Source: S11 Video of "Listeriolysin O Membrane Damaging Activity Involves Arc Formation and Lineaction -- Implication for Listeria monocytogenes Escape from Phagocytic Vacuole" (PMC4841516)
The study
The authors use high-speed atomic force microscopy (HS-AFM) to film listeriolysin O (LLO), a cholesterol-dependent toxin of the bacterium Listeria monocytogenes, on artificial lipid membranes, and test how membrane cholesterol and pH affect what it does.

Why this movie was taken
It is the alkaline condition of a pH comparison (5.6, 7.6, 9.6) at fixed cholesterol. No cells are filmed. The sample is a supported bilayer of DOPC:cholesterol 4:1 (20 mol% cholesterol) on mica, in 20 mM MES, 100 mM NaCl, 1 mM EDTA, pH 9.6, with 500 nM LLO at room temperature. There is no fluorescent marker: colour reports height, brighter being higher, with a full colour scale of 13 nm. Single panel, 600 nm wide (about 2 nm per pixel), 3 s per image, 142 frames, so about 7 min if every image is kept. No clock or labels are printed, and the moment of toxin addition relative to the first frame is not stated.

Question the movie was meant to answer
At pH 9.6, what does LLO do on the membrane surface and at membrane edges, and does the membrane area change over time?

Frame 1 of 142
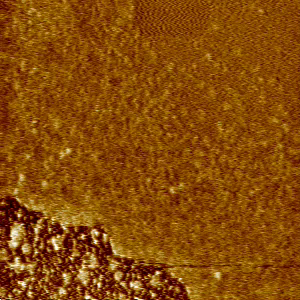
The system is a single sheet of DOPC and cholesterol lying on mica, exposed to LLO, the toxin Listeria uses to escape the phagosome. In earlier work, LLO monomers bind cholesterol through domain 4, diffuse on the membrane and assemble into arcs and rings. These stand tall as prepores, then drop as their β-hairpins insert and perforate the bilayer. Acidic pH favours this activity, while at neutral and alkaline pH, especially when warm, the toxin can unfold prematurely and aggregate. The movie asks what LLO still does at pH 9.6, with room temperature possibly protecting its fold, and whether the membrane is lost or stays intact.

At this moment the bilayer is continuous but not smooth: a fine, low grain covers most of it, with a few taller isolated particles, perhaps bound toxin or small aggregates. Companion bilayers at lower pH or without cholesterol look much smoother before any attack, so the grain may be weakly bound protein, though a rough support could also cause it. No arcs, rings or pores are resolved. The sheet ends at an irregular, stepped edge, slightly raised in places, where lipid or toxin may have gathered. Beyond that edge, the lower ground is crowded with particles of mixed size, probably LLO adsorbed to exposed mica, though lipid debris is possible. A single image cannot show whether LLO made this gap or it was there before, so the edge's movement is the thing to follow.

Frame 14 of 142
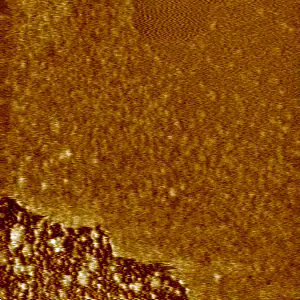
The bilayer is holding steady: over about 39 s, LLO neither removes measurable membrane nor opens a resolvable arc or pore. The stepped edge keeps its outline, apart from an offset of about 4 nm shared with the particles that reads as sample drift. One short stretch of the margin looks streaky from line to line, perhaps loosely held lipid or the tip disturbing it, but it does not retreat.

DOPC with cholesterol is fluid at room temperature, so line tension should smooth a free edge. That this one stays jagged suggests it is pinned, probably by mica adhesion and the material crowding the exposed ground, whose larger clumps also stay put.

The taller particles on the bilayer keep their places, and most of the fine grain also keeps its pattern and drifts with the sample. Both argue against freely diffusing LLO monomers as their source and fit anchored material, aggregates or membrane defects. Mobile monomers could still be present, moving too fast to resolve at 3 s per image, so the lack of arcs does not show that binding has failed.

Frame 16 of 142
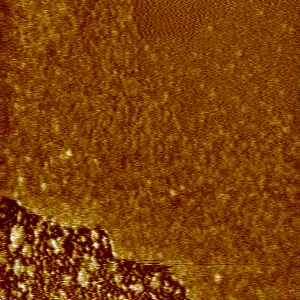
The membrane and toxin layer show no lasting change over these 6 s. The bilayer keeps its stepped edge, the larger clumps beyond it stay where they were, and LLO still forms no resolvable arc, ring or pore. The anchored particles on the bilayer also remain in place, differing only by the flicker seen from one image to the next.

The loosely held stretch of margin is again streaky, and a thin low line briefly runs from it across the intact bilayer. Because it follows a single scan line and is almost gone in the next image, it is best read as the tip losing tracking, perhaps after catching loose lipid or protein, and not as a crack opened by LLO. The streaking therefore leans toward tip disturbance, though weakly attached material there may make it more likely. The bilayer behind it is unbroken afterward, so a passing mechanical disturbance is not enough to start a retreat.

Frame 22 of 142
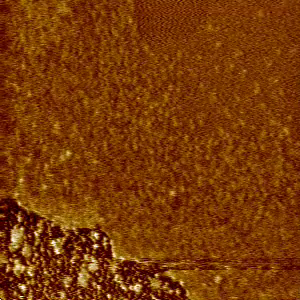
The bilayer again keeps its area: over these 18 s LLO shifts no stretch of the margin and builds no resolvable arc, ring or pore, and the clumps on the exposed ground stay anchored.

The disturbance at the loosely held stretch of margin comes and goes, then strengthens into a band of low streaks crossing the whole bilayer beyond it. It follows the scan direction and the membrane just above and below is unchanged, so this is most likely the tip losing tracking, not a tear made by toxin. Because it keeps starting from the same stretch, weakly attached lipid or protein there is probably being caught. Whether the bilayer within the band is intact has to be judged from the next clean image.

Two particles on the bilayer near the edge become fainter without moving. They may have lost a little material, but the change is close to flicker and is not evidence that LLO has inserted.

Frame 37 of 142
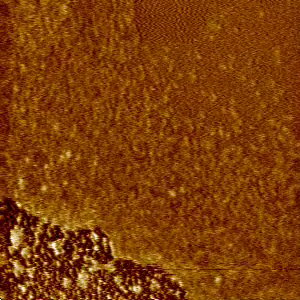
The bilayer survives the disturbance that swept across it, which settles the question left open by the last note. The broad band of low streaks clears in several images, where the membrane beneath is continuous. Bands and thin lines keep returning from the same stretch, one of them nearly as broad, so they report the tip losing tracking and not a tear. A fluid bilayer could in principle reseal a narrow break, but a gap held open by inserted LLO should have persisted.

Over these 45 s the margin neither retreats nor advances resolvably, and the larger clumps on the exposed ground remain anchored. In the last two images, however, separate grains there, next to the loose stretch, are abruptly joined by an elongated, smeared clump, probably loose toxin or lipid debris that the tip drags along.

Far from the edge, a few faint bumps gather into a loose cluster about 25 nm wide. They are much lower than the anchored particles, so the cluster is not a tall prepore arc; weakly bound LLO meeting on the membrane is one guess. The two particles that had faded near the edge are clear again, so their dimming was flicker. The membrane therefore seems stable at pH 9.6 so far.

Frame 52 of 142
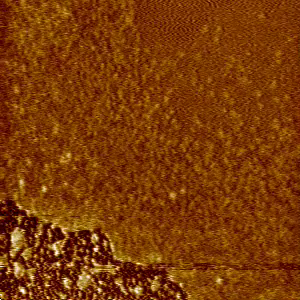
The bilayer still shows no lasting response to LLO: over another 45 s its margin stays within the small shift shared by the anchored particles, and the toxin opens no resolvable arc, ring or pore. By about two and a half minutes of recording, its area is unchanged at this resolution. A sheet being steadily dissolved from its edge at any appreciable rate should have retreated visibly by now, although slow loss of a few nanometres would escape detection.

The low streaks fade almost completely midway, with unbroken membrane beneath, then return, again arguing for tip disturbance. The elongated clump on the exposed ground lies close to the same scan lines and stays smeared throughout, so the loose material being caught may be this clump, probably adsorbed toxin or lipid debris, as much as the margin itself.

The taller particles on the bilayer keep their places. The loose cluster of faint bumps far from the edge is clearest around the middle of this interval, then starts to spread apart without gaining height. Whatever gathered there, if it is LLO, did not lock into a stable assembly.

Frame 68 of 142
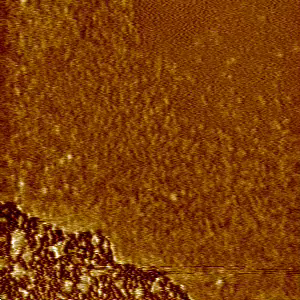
The membrane still shows no lasting response to LLO: over these 48 s, to about three and a half minutes of recording, the bilayer neither loses nor gains resolvable area. The stepped margin and the clumps on the exposed ground shift together by only a few nanometres, as expected from drift, and the toxin builds no resolvable arc, ring or pore.

The slightly raised strip of bilayer along the margin persists without spreading inward, so if it contains gathered toxin or lipid, that material is not visibly accumulating. An image-flattening effect beside the lower ground could also produce it.

The taller particles on the bilayer hold their positions while fluctuating in height, including a bright one in mid-membrane and its fainter neighbour, which both persist. The loose cluster of faint bumps far from the edge thins to one or two. That fits weakly held material that moves or leaves, not a growing oligomer. LLO is therefore not assembling stably here, though this does not reveal whether binding, oligomerisation or folding is the failed step.

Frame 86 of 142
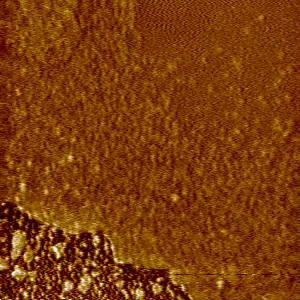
The bilayer still resists any visible attack by LLO: over these 54 s, to about four and a quarter minutes of recording, the toxin opens no resolvable arc, ring or pore. The margin and the larger clumps on the exposed ground keep their outlines, which again suggests a pinned edge.

The main change is on the exposed ground. The elongated clump shrinks early in this interval and is then gone, about two minutes after it appeared. The low streaks become rarer at about the same time, falling from roughly four images in five to one in three. Loose material caught by the tip was therefore probably one source of the streaks, but some began before the clump appeared, so it was not the only one. With less disturbance the bilayer at the loose stretch shows a sharper corner, yet its edge lies within about 4 nm of where it was, so lipid loss is not established.

The taller particles stay anchored, although the fainter of the mid-membrane pair begins to dim and the last of the distant cluster disappears. Stable LLO assemblies are still not accumulating.

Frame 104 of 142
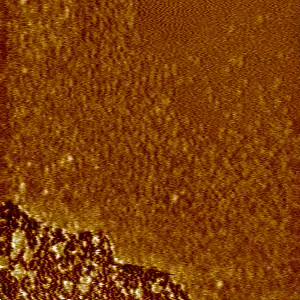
The bilayer still withstands LLO: over these 54 s, to just over five minutes of recording, its margin does not retreat and the toxin opens no resolvable arc, ring or pore. The low streaks strengthen in two brief bursts and each time fade almost entirely, leaving continuous membrane where they ran and an anchored particle beside them still in place.

With that stretch now clear, the bilayer edge there slopes smoothly instead of ending in the squared corner seen before. That corner was probably shaped partly by the tip disturbance. A small rearrangement of loosely held lipid remains possible, but LLO is not progressively eroding this edge.

The clumps on the exposed ground look grainier but stay in position, and the taller particles on the bilayer neither move nor multiply. The fainter member of the mid-membrane pair stays dim. The fine grain of the bilayer rearranges more than the particles on the exposed ground do, so some of it may be weakly held and slowly moving. Unresolved mobile LLO on the membrane is still not excluded.

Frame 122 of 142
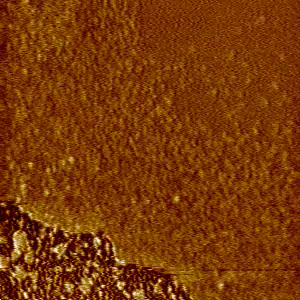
The bilayer remains unbroken and its area is unchanged over these 54 s, to about six minutes of recording, with no resolvable LLO arc, ring or pore. The margin moves with the anchored particles by a few nanometres, as drift would. A thin low line returns on and off from the loosely held stretch, leaving the edge in place, so something there is probably still weakly attached and catching the tip.

The fainter particle of the mid-membrane pair, which has been dimming for over a minute, now sinks almost into the background grain while its bright neighbour stays. This is longer than image-to-image flicker, so the particle probably lost material or detached; no hole opens where it was, so it leaves no sign of a pore.

If the clumps on the exposed ground are LLO, toxin lying beside the membrane edge is not attacking it, as expected if it is misfolded or stuck to mica. In other work, related toxins and LLO usually need more than 30 mol% cholesterol to bind phosphatidylcholine liposomes [PMC5744101], so 20 mol% may weaken binding. It cannot be the whole reason, because companion bilayers with the same cholesterol are disrupted by LLO at pH 5.6 and 7.6.

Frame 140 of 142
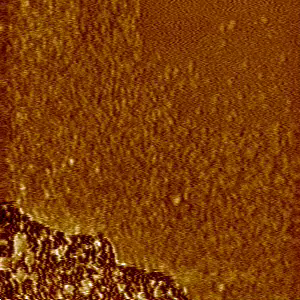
The bilayer ends the recording as it began: over these last 54 s, to about seven minutes, LLO opens no resolvable arc, ring or pore and the membrane area does not measurably change. The stepped margin and the larger clumps on the exposed ground keep their outlines within a few nanometres, and the raised strip along the edge has not spread inward. Low lines from the loosely held stretch strengthen, then vanish, again leaving continuous membrane.

Far from the edge, faint bumps reappear and change position between images, showing as a pair in the latest one. They persist over several images, so they are more than noise, and their shifting fits weakly bound material moving on the membrane, perhaps LLO. They stay low and do not grow into an arc.

In other work, a triad of acidic residues in domain 3 acts as LLO's pH sensor, and at neutral pH that domain unfolds rapidly and irreversibly [PMC5784117]. That could explain the inactivity here. Weak binding at pH 9.6 could too, and this movie alone cannot distinguish them.

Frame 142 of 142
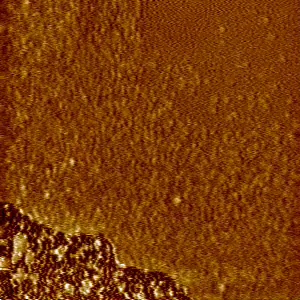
The bilayer and LLO show no lasting change over these final 6 s. The margin and the clumps on the exposed ground stay in place, and a thin low line from the loosely held stretch appears for one image, then vanishes over unbroken membrane. The faint pair seen far from the edge is already breaking up: its brighter member is gone and only a weak spot remains. That rules out a growing LLO assembly there and fits a weakly bound particle that moved away or detached.

So over about seven minutes at pH 9.6, LLO forms no resolvable arcs, rings or pores and removes no measurable membrane, either from within the sheet or at its edge. The steady edge is partly weak evidence, because adhesion to mica probably pins it; the absence of pores across the open bilayer is stronger. LLO was probably inactivated before it could assemble. Low cholesterol alone is not a sufficient explanation, since LLO disrupts companion bilayers of the same cholesterol content at lower pH, but poor binding caused by the alkaline pH remains possible.

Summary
LLO normally binds membrane cholesterol, diffuses, assembles into tall arc and ring prepores, then drops and inserts β-hairpins that perforate the bilayer. No assembly, insertion or pore is resolved here. From the first image (0 s) to the last (about 7 min), the DOPC:cholesterol sheet stays continuous beside lower ground crowded with particles, probably LLO adsorbed to mica or lipid debris. The stepped margin and the anchored particles shift together by roughly 20 nm in total, consistent with drift and not lipid loss. Low streaks come and go from one stretch of margin, with unbroken membrane where they ran, so they most likely report tip disturbance. They become rarer after about 3.5 min, when a smeared clump that appeared on the exposed ground at about 1.8 min is lost. The bilayer is not smooth: a fine grain covers it and slowly rearranges. Far from the edge, faint bumps form a loose cluster at about 1.5 to 2.5 min, disperse, and shift about again near the end. One faint mid-membrane particle fades between about 4 and 6 min; the taller ones persist. LLO was probably inactivated at this pH, since its domain 3 unfolds irreversibly even at neutral pH in other work [PMC5784117]. Weak binding at pH 9.6 would look similar.

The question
At pH 9.6, LLO forms no resolvable arcs, rings or pores on the membrane, does not progressively erode its edge, and causes no measurable change in membrane area over about 7 min. Frames 1, 68 and 142 show this: the margin keeps its outline relative to fixed particles, mostly to within about 6 nm. Frames 46 and 104 show that the streaked region is continuous when the streaks clear. With the same cholesterol, the companion movies differ: at pH 7.6 most of the field is disrupted within 5 min, starting at edges, and at pH 5.6 LLO arcs line the edges and then break up the sheet. Cholesterol content alone therefore does not explain the resistance, and pH is the likely cause. The answer is limited in two ways. At pH 5.6 clear arcs take about 6 min of recording to appear, and the time of toxin addition here is unknown, so a longer delay is not excluded. Nor are very small losses, or action before recording, including making the original gap.

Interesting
First, the bilayer edge stays jagged although this lipid mixture is fluid. Mica adhesion or adsorbed material probably pins it (moderately sure), which could hide weak edge activity. Test edges without toxin, on a less adhesive support, and measure lipid mobility by fluorescence recovery.

Second, the bilayer carries a low grain that the companion bilayers lack before attack, plus taller particles that stay put for minutes and faint ones that shift. They could be LLO that binds weakly without assembling, or roughness of the sheet or support (unsure). At pH 5.6 the sheet shows many bright single-line streaks before arcs form, probably fast toxin; such streaks are nearly absent here, which suggests less tall, mobile toxin. Film the same area before and after adding toxin, and compare labelled LLO with a cholesterol-binding mutant.

Third, dense particles lie beside intact membrane. In the cholesterol-free companion movie, particles cover exposed mica while the bilayer next to them stays whole, so adsorbed LLO is the likely identity (moderately sure). Image this buffer without LLO, measure LLO folding and binding to liposomes at pH 9.6, then acidify during imaging: recovered activity would argue for reversible inhibition, whereas none would fit irreversible unfolding.

